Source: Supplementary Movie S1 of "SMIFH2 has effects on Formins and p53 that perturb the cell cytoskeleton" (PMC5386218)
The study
SMIFH2 is a small molecule that blocks the FH2 domain of formins, proteins that polymerise actin; several formins also bind microtubules. The authors treat cultured cells with SMIFH2 and follow the cytoskeleton, the Golgi, cell movement and selected proteins over time.

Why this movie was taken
It is the live-cell counterpart of a time course on fixed, stained cells. Human U2OS cells express EGFP-LifeAct (labels F-actin; left panel, "F-actin") and mCherry-α-Tubulin (labels microtubules; right panel, "Tubulin"). Both panels show the same field in greyscale. The cells are treated with SMIFH2, 25 µM unless stated otherwise; the exact moment of addition relative to 00:00 is not stated. They appear to be the control (not p53-depleted) cells of a later comparison. Each frame is a single basal confocal section, one every 20 min; the printed clock (h:min) runs from 00:00 to 21:20. The methods describe correction for bleaching and minor drift. Scale bar 20 µm.

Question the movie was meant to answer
Do the actin cytoskeleton and the microtubules change over time in cells given SMIFH2, and if so how and when?

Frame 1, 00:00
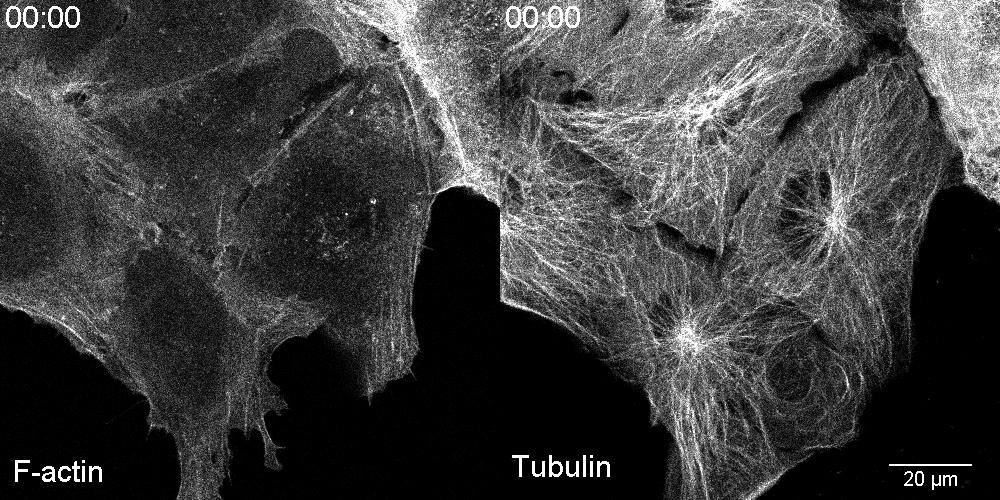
These U2OS cells are spread in a cohesive island with free edges, and their two main cytoskeletal systems are still well organised. Formins use their FH2 domains to nucleate actin and elongate unbranched filaments, which myosin II and crosslinkers gather into contractile stress fibres anchored at adhesions; several formins also bind and stabilise microtubules. SMIFH2 should weaken the actin side first, and the movie asks whether, and when, microtubules follow. Since the time of addition is not given, this frame is only the earliest reference, not a proven untreated state.

LifeAct shows F-actin bundles running along free margins and cell–cell borders and into a tapering protrusion at the island's lower edge, where short spikes probably mark adhesion sites or retraction fibres. The cell interiors hold few thick bundles, and one cell carries scattered actin puncta. Tubulin shows long microtubules radiating from bright foci, presumably centrosomes, beside darker nuclei and reaching close to the cell edges; the close-up resolves many as separate, gently curved filaments. One cell at the lower margin instead has microtubules curving in rings. It has almost no LifeAct signal, most likely because it expresses little reporter, so its actin cannot be judged. Neither network shows obvious collapse.

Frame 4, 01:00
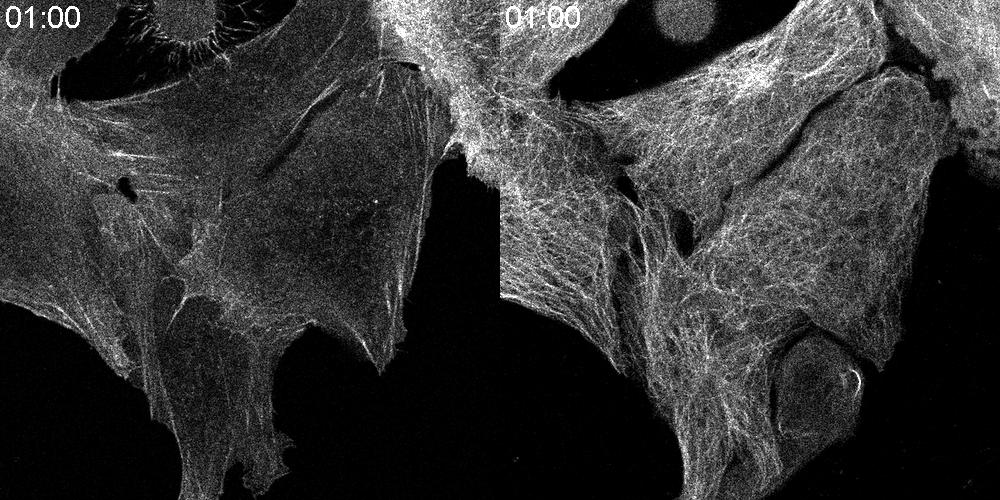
Actin has not collapsed in this first hour, so any formin inhibition is not yet dismantling the stress fibres. LifeAct shows straight bundles persisting along the right-hand free margin and new, sharper parallel ones beside the left cell–cell border, probably carried by existing filaments and myosin II. Cell contacts are loosening nearby: small gaps open where several cells meet, and microtubules run in strands alongside them. The bright cell at the right loses its smooth, cabled margin and draws back about 4 µm with a ragged edge, perhaps because adhesion or actin support is weakening there.

By 00:20 one upper cell has rounded up, leaving actin-rich retraction fibres on the substrate. That is probably mitotic entry, though no spindle is visible and drug-induced contraction is possible.

Microtubules are the first system to change visibly. The large right-hand cell's aster is gone by 00:40, replaced by a dense mesh, while the lower and upper cells keep only blurred foci at 01:00. Nuclear shadows and actin puncta fade too, so a focal shift may contribute. LifeAct bundles nevertheless stay sharp in the same section, so loss of centrosomal organisation is possible but unproven.

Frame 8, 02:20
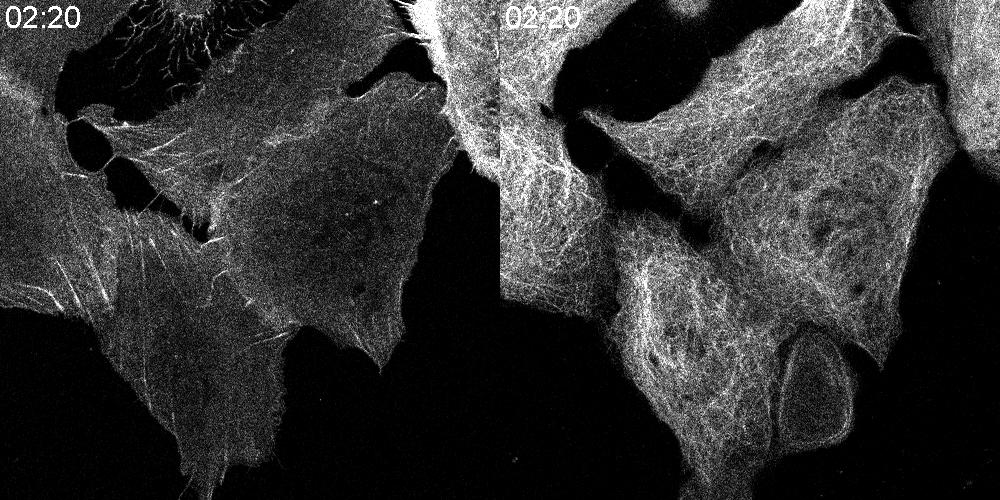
Actin now follows the microtubules into disorder. LifeAct shows the long stress fibres of the right-hand free margin breaking down between 01:20 and 02:20, while short, thick bundles persist or strengthen where the left and lower cells meet. Formin loss could starve long cables of new filament while myosin II gathers what remains into shorter bundles. SMIFH2 can also block stress-fibre contraction and, at higher doses, myosin II itself (PMC8121067), and ordinary turnover is possible.

Neighbouring cells pull apart: gaps enlarge and link up, crossed by thin actin strands, probably retraction fibres. The bright right-hand cell, already drawing back, now separates from its neighbours, leaving similar spikes.

In the left cell, parallel microtubules give way to a curved tangle; in the lower cell they concentrate centrally, leaving microtubule-poor margins where LifeAct remains. Nuclear shadows reappear in the lower and large cells from 01:20 without their asters, so focus alone does not explain the lost foci. Lost actin guidance or direct loss of stabilisation could.

The rounded upper cell stays round for about two hours without visible division, which weakens normal mitosis as the explanation, though arrest remains possible.

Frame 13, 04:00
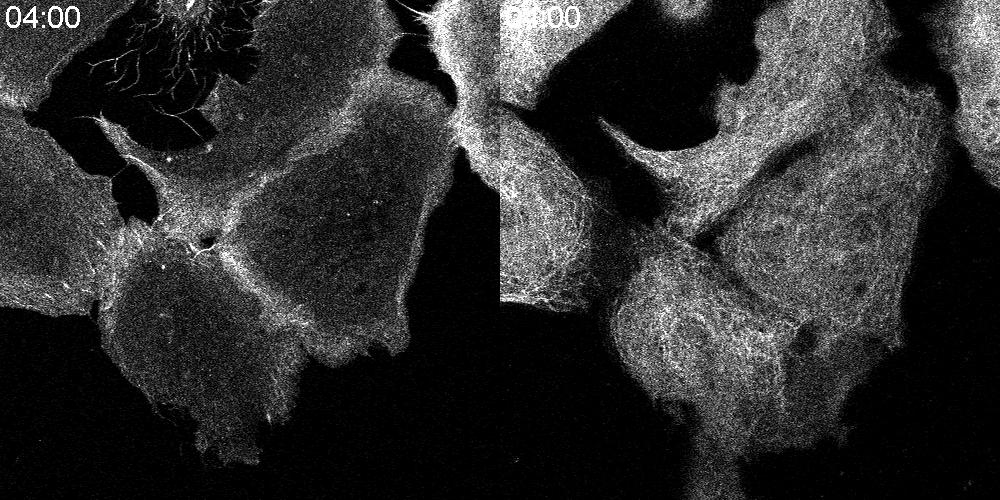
The actin cytoskeleton is shifting from stress fibres to a diffuse peripheral mesh. LifeAct shows the lower cell's long fibres fading by about 03:00, and the left cell's thick bundles shrinking to short remnants by 04:00, so their earlier strengthening was transient. Retraction fibres stay sharp, arguing against defocus alone. Broad actin bands meanwhile grow along cell–cell borders, especially around the large right-hand cell. Formin-dependent bundles probably cannot be replenished, while Arp2/3-built branched actin persists; that is a guess.

Microtubules withdraw from these actin-rich borders and curve around the cell bodies, with only a few stragglers reaching into the zone between the left and lower cells. Loss of guiding bundles, actin retrograde flow or direct destabilisation could each explain this. Blur by 04:00 hides single filaments, so polymer loss is unproven.

The lower cell retracts its tapering protrusion, and the upper cell narrows into a curved tail. The LifeAct-poor cell loses its microtubule ring while its outline becomes ragged and spreads.

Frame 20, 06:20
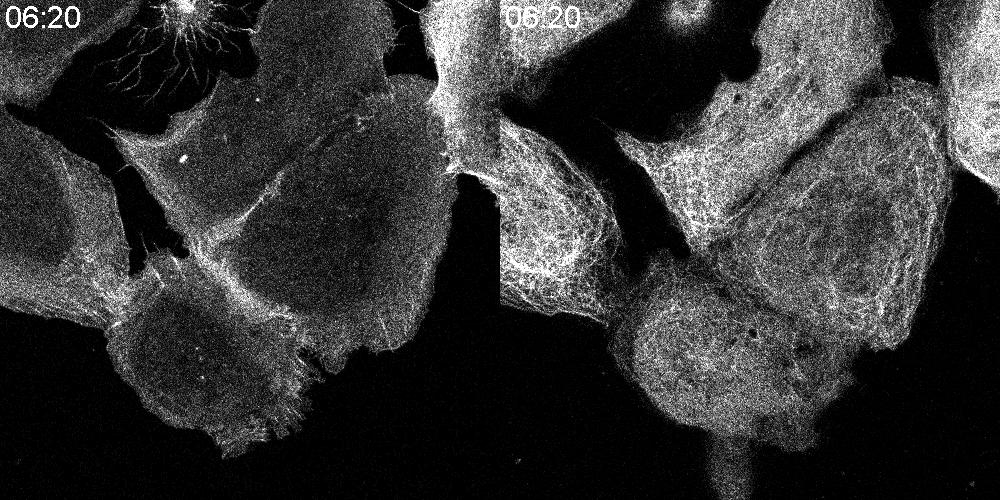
Microtubule responses now split between cells. In the left cell and the large right-hand cell they gather into thick, curved arrays that circle the cell body, mainly after 05:00, and some left-cell loops bend back near its edge, as if growing microtubules are deflected there. The lower cell instead loses nearly all its distinct filaments between about 05:20 and 06:20, leaving an even tubulin haze of nearly unchanged brightness with a few small dark, vesicle-like holes. LifeAct spikes stay sharp in that cell and filaments stay sharp next door, so depolymerisation to soluble tubulin is more likely than defocus alone. Loss of formin-based stabilisation would fit, but is unproven.

The broad actin band between the upper and large cells thins to a narrow, broken line, so its earlier growth was temporary. LifeAct shows the large cell's free-edge cable dissolving into a diffuse fringe while that margin bulges outward, consistent with lost contractile tension. Short spikes persist in the lower cell, so bundling is not abolished.

Protrusion also survives: the upper cell fills in its concave margin, mostly after 06:00. The rounded cell remains round after six hours, suggesting arrest or failed respreading rather than normal mitosis.

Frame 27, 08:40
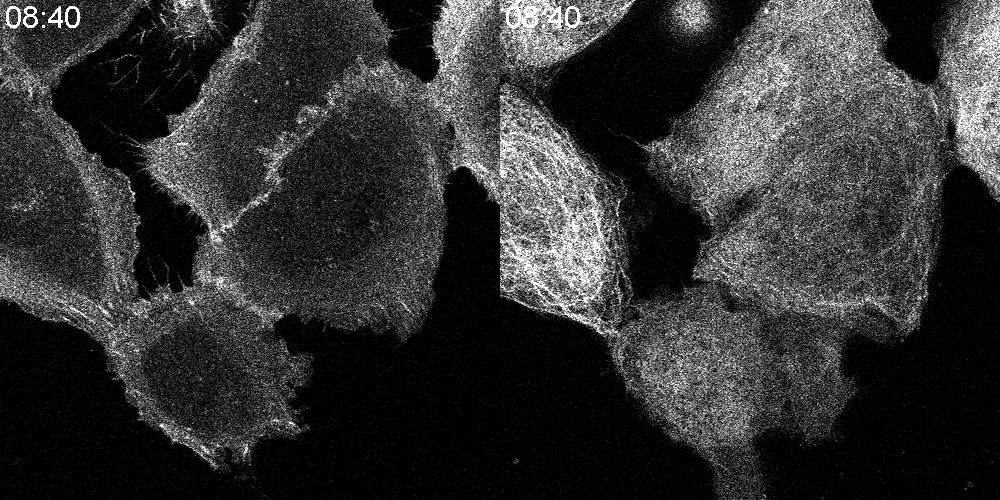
Two cells now largely lack resolvable microtubules while a neighbour keeps them. The upper cell joins the lower one: its filaments thin to a haze between 06:40 and 08:40, with a few strands left near its tip. The left cell holds dense circumferential loops in the same section as it spreads to meet its upper-left neighbour, so depolymerisation in some cells is likelier than a focus shift across the field. The large cell is intermediate, its finer arrays clearest near its margins.

Actin bundling survives briefly: LifeAct shows parallel fibres along the left cell's gap-facing margin at 06:40–07:20, lost by 08:00. Protrusive actin is more active. From about 07:00 the narrow upper–large cell border turns into ruffled folds, first at separate spots and along most of its length by 08:20. The tubulin-poor cleft beside it largely closes, so the two cells are probably re-spreading against or over each other. Branched, Arp2/3-built actin could drive this; that is a guess.

The actin band between the large and lower cells fades, and the upper cell's tip withdraws, leaving retraction fibres. The lower cell extends a basal flap around 07:00–07:20, then pulls it back into spikes. The rounded cell stays round, its retraction fibres sparser by 08:40.

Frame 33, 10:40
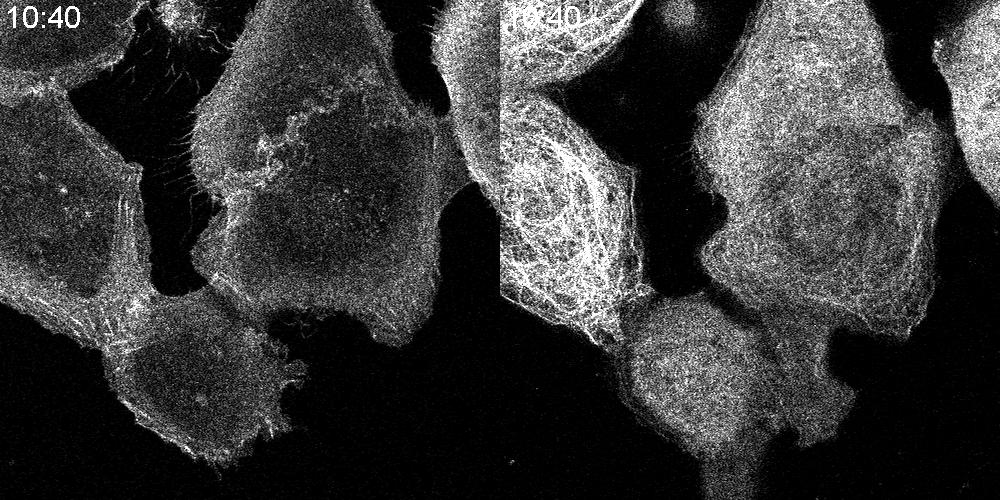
The left cell again assembles contractile actin bundles some ten hours into the recording, so the loss of stress fibres is neither complete nor one-way. LifeAct shows parallel fibres emerging along its gap-facing margin from about 09:40 and a thickened junction with the lower cell, where the ragged edge becomes a smooth concave arc, consistent with tension. Residual formin activity, myosin-driven gathering of existing filaments or declining drug potency could explain this; SMIFH2 is reported to decay inside cells within 4–5 h (PMC10218792). Internal actin patches peak around 10:00, then diminish.

The left cell's microtubules coarsen into thick loops, with a nearly straight strand beside the new actin fibres by 10:40, suggesting local co-alignment. The upper-left cell now shows similar arcs. The lower and upper cells still show mostly even tubulin haze in the same section, so recovery is cell by cell rather than field-wide.

Ruffling spreads along the upper–large cell border as the remaining tubulin-poor cleft closes, supporting overlap. The upper cell's pointed tip rounds off, leaving retraction fibres.

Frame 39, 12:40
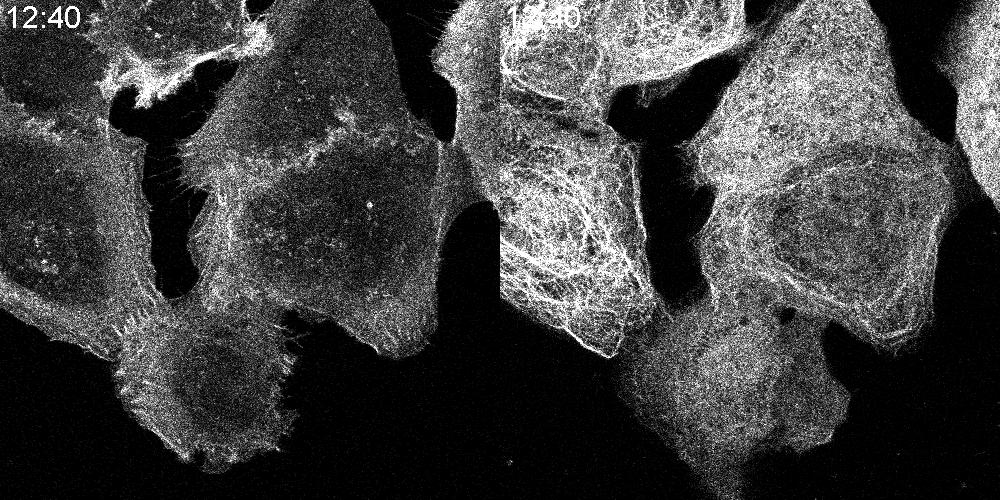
The rounded cell at the top edge appears to respread after about eleven hours, so its rounding was not terminal and it still has protrusive machinery. Small round blebs appear in its place at 11:20 and LifeAct-rich ruffles by 11:40, and by 12:40 a broad front bridges toward both neighbours, with tubulin arcs running behind it. Exit from a prolonged mitotic arrest would fit, since cells often bleb as they leave mitosis, but no division is visible, and because the cell is mostly out of field, an incoming neighbour is possible. Branched actin probably drives the ruffles.

The left cell's recovery of bundles was short-lived: its parallel fibres persist at 11:00 but are gone by 11:20, leaving a diffuse margin. A straight microtubule strand nevertheless lies along that edge at 12:40, so thick actin bundles are not needed to keep it there.

In the large cell, microtubules condense into an oval ring around the cell centre, clearest at 12:40. The lower cell spreads and surrounds itself with short radial actin spikes although its tubulin remains a haze with few resolvable filaments, so spreading and small-bundle assembly need no obvious microtubule array at this plane. Ruffling along the upper–large border subsides.

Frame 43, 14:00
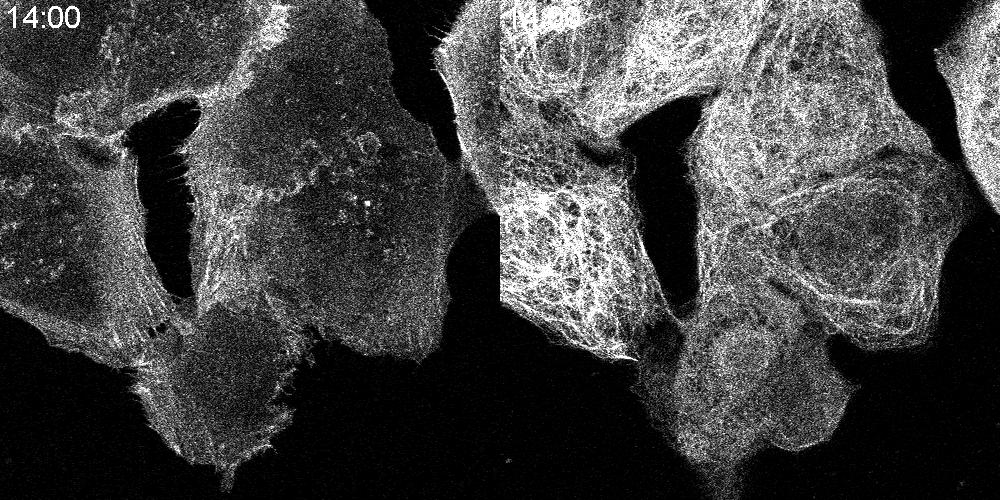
The cells around the central gap rebuild contractile actin at its edges. LifeAct shows parallel bundles forming on the large cell's gap-facing side from about 13:20, while fibres converge on the left cell's junction with the lower cell. The jagged margin straightens by 14:00 and microtubules run alongside it, so bundle recovery now involves more than the left cell. Residual formin activity, waning drug or myosin gathering existing filaments could explain this.

The respread upper cell (or incoming neighbour) trades its ruffled front for a smooth, actin-lined edge by 13:20, then tightens its contact with the upper cell, where an actin-rich border develops.

Microtubules begin to return in the upper cell, where filaments line its margins again by 14:00, while the lower cell still holds mostly haze around its centre. The left cell's loops give way to a coarse mesh around round, tubulin-free holes, possibly vesicles or vacuoles; a shift in focal level could contribute. The large cell keeps its ring, so responses still diverge. The lower cell narrows to a short tail, and small holes open at its junction with the left cell, suggesting tension there.

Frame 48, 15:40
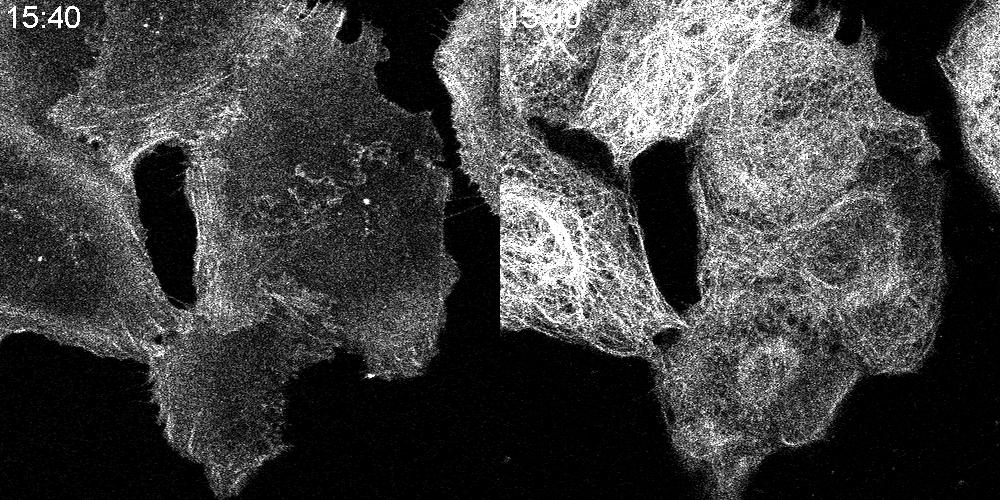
The cells bordering the central gap extend their recovery into a nearly continuous contractile rim, so actin bundle assembly is now sustained in more than one cell. On the upper and large cells' gap-facing side, LifeAct fibres align along the margin from about 14:40 and persist, with a microtubule strand beside them. The spikes spanning the gap largely disappear. The respread cell's bright border with the upper cell fades, and curved parallel bundles arch over the gap by 15:20. Waning drug or residual formin activity would fit, but neither is tested here.

Microtubules return too. The lower cell, mostly haze since about 06:20, shows filaments around its nucleus and in its tail by 15:20–15:40. The respread cell's microtubules radiate from a bright focus around 14:20–15:00, probably a centrosome, so radial organisation is still possible. The left cell's tubulin-free holes become less prominent by 15:00, and thick arcs gather around its centre. Microtubules leave its contact with the respread cell while LifeAct persists there, so this is mostly an actin-rich lamella, not a gap.

The large cell's coarse ring loosens into a finer mesh as its lower edge spreads and its cleft with the lower cell closes. At 15:40 it parts from its right-hand neighbour, leaving only thin threads.

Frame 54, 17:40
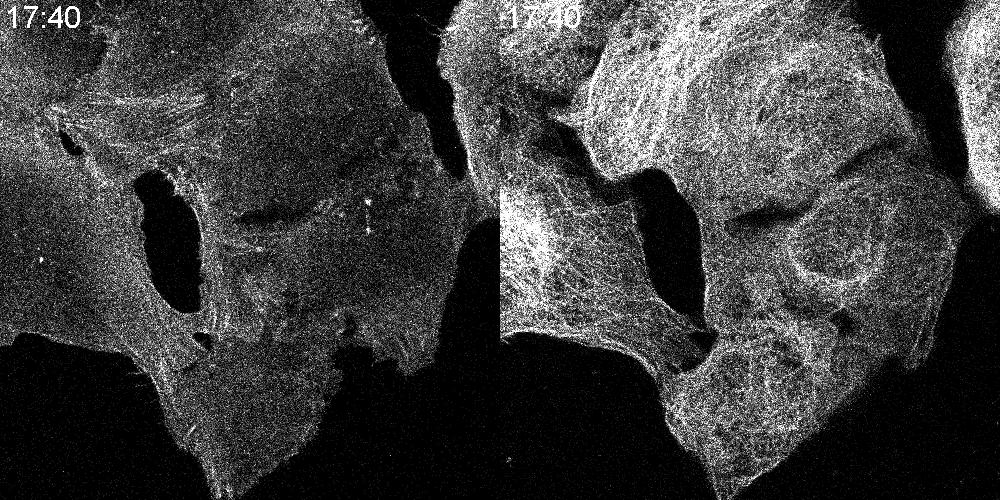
The upper cells now assemble the longest actin bundles since the early stress fibres were lost. LifeAct shows parallel fibres lengthening diagonally across them from about 16:20 to 17:00, then shortening by 17:40 to a compact bundle ending at the contact with the left cell. This probably reflects contractile assembly with residual or recovering formin activity. Small holes opening at the contacts fit tension there, though weak adhesion could also explain them.

Bundles and microtubules do not recover together. In the left cell, the microtubule strand along the gap edge frays after 16:20 and is lost by 17:20, and the tubulin-poor lamella joins the gap in the tubulin view while LifeAct still spans it. Its central arcs blur by 17:40, perhaps partly from focus. The lower cell meanwhile extends its returning filaments into a basket around its nucleus.

The large cell re-forms its oval microtubule ring, so the earlier loosening was reversible, and it touches its right-hand neighbour again by 16:00 after their brief parting. Its border with the upper cell reopens as slits poor in both markers, so that closure was not stable either.

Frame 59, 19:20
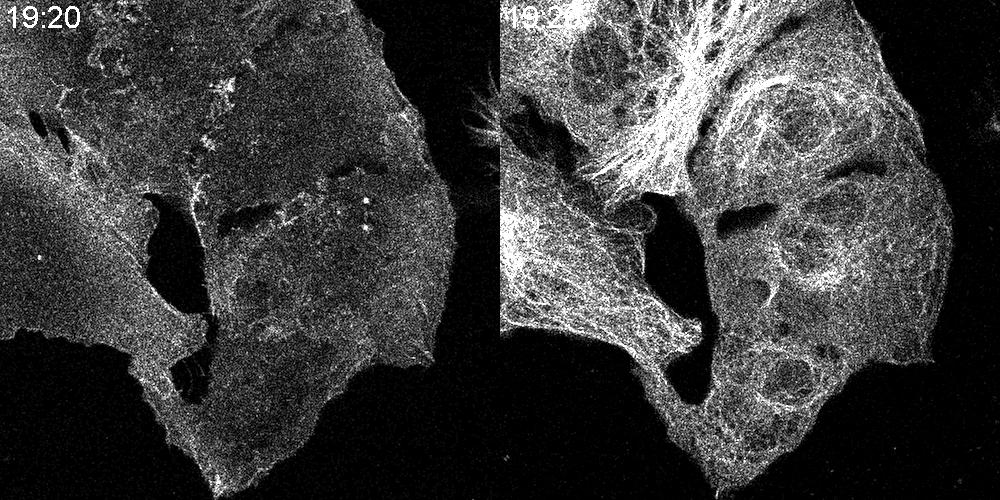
The actin recovery proves reversible, while microtubules assemble some of their thickest arrays, so the two systems clearly separate. LifeAct shows the upper cells' diagonal fibres curving and thinning after 18:20 and gone by 19:20, and the rim of the gap shrinks to a thin line, so the assembly I called sustained at 15:40 was not. Convoluted actin folds appear along the upper cells' borders instead, mostly from 18:40, probably branched, ruffling membrane.

The respread cell's microtubules meanwhile converge into a dense, nearly straight bundle that splays toward the gap, strongest by 19:20. Rings around dark ovals, probably nuclei, sharpen in the upper, large and lower cells, partly perhaps from focus. Straight microtubule arrays therefore need no thick actin bundle at this plane; residual crosslinking or cell shape may align them.

Adhesion weakens too: the left cell peels from the lower cell from 18:00, leaving thin strands, and the right-hand neighbour retracts into spikes by 19:20.

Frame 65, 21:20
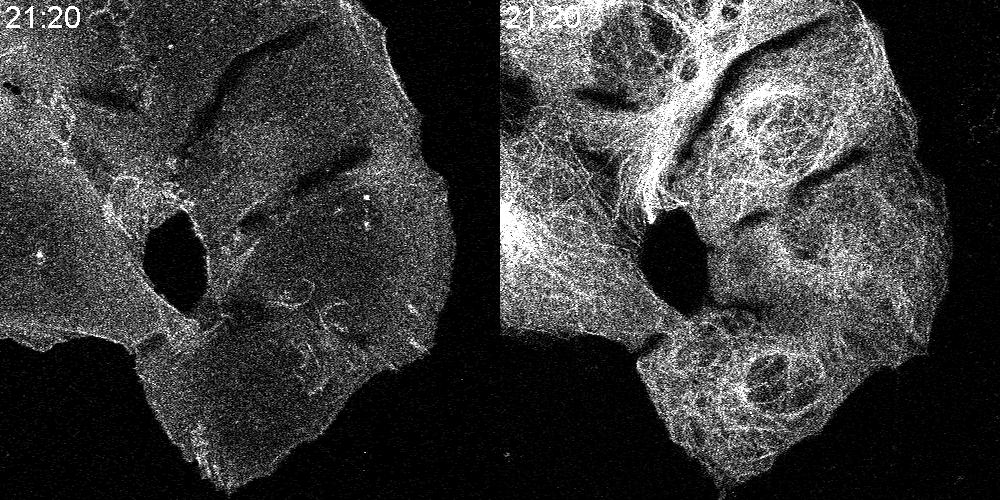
The left and lower cells re-adhere, so the peeling I read as weakening adhesion was reversible: their side gap shrinks and closes by 20:20, and the central gap becomes a smooth oval with only a thin LifeAct rim. Contact fails elsewhere, as a cleft poor in both markers opens between the respread and upper cells from about 19:40 and lengthens to 21:20, perhaps where membranes lift or part. LifeAct folds spread along the large–lower border from 20:20, peak at 21:00 and leave loops, probably ruffles on overlapping membrane.

The left cell extends microtubules into its formerly tubulin-poor lamella from 20:20, fanning from a bright central region, while the respread cell's dense bundle bends toward the gap. Curved arrays still encircle nuclei in the upper and lower cells, but the large cell's ring fades to a faint mesh by 21:00.

After 21 hours, long stress fibres remain largely absent despite transient recoveries. Microtubules are present in most cells but rearranged, including in the two that had shown little but tubulin haze for hours. That fits formin inhibition reaching both systems, but without an untreated control here, direct and secondary effects cannot be separated.

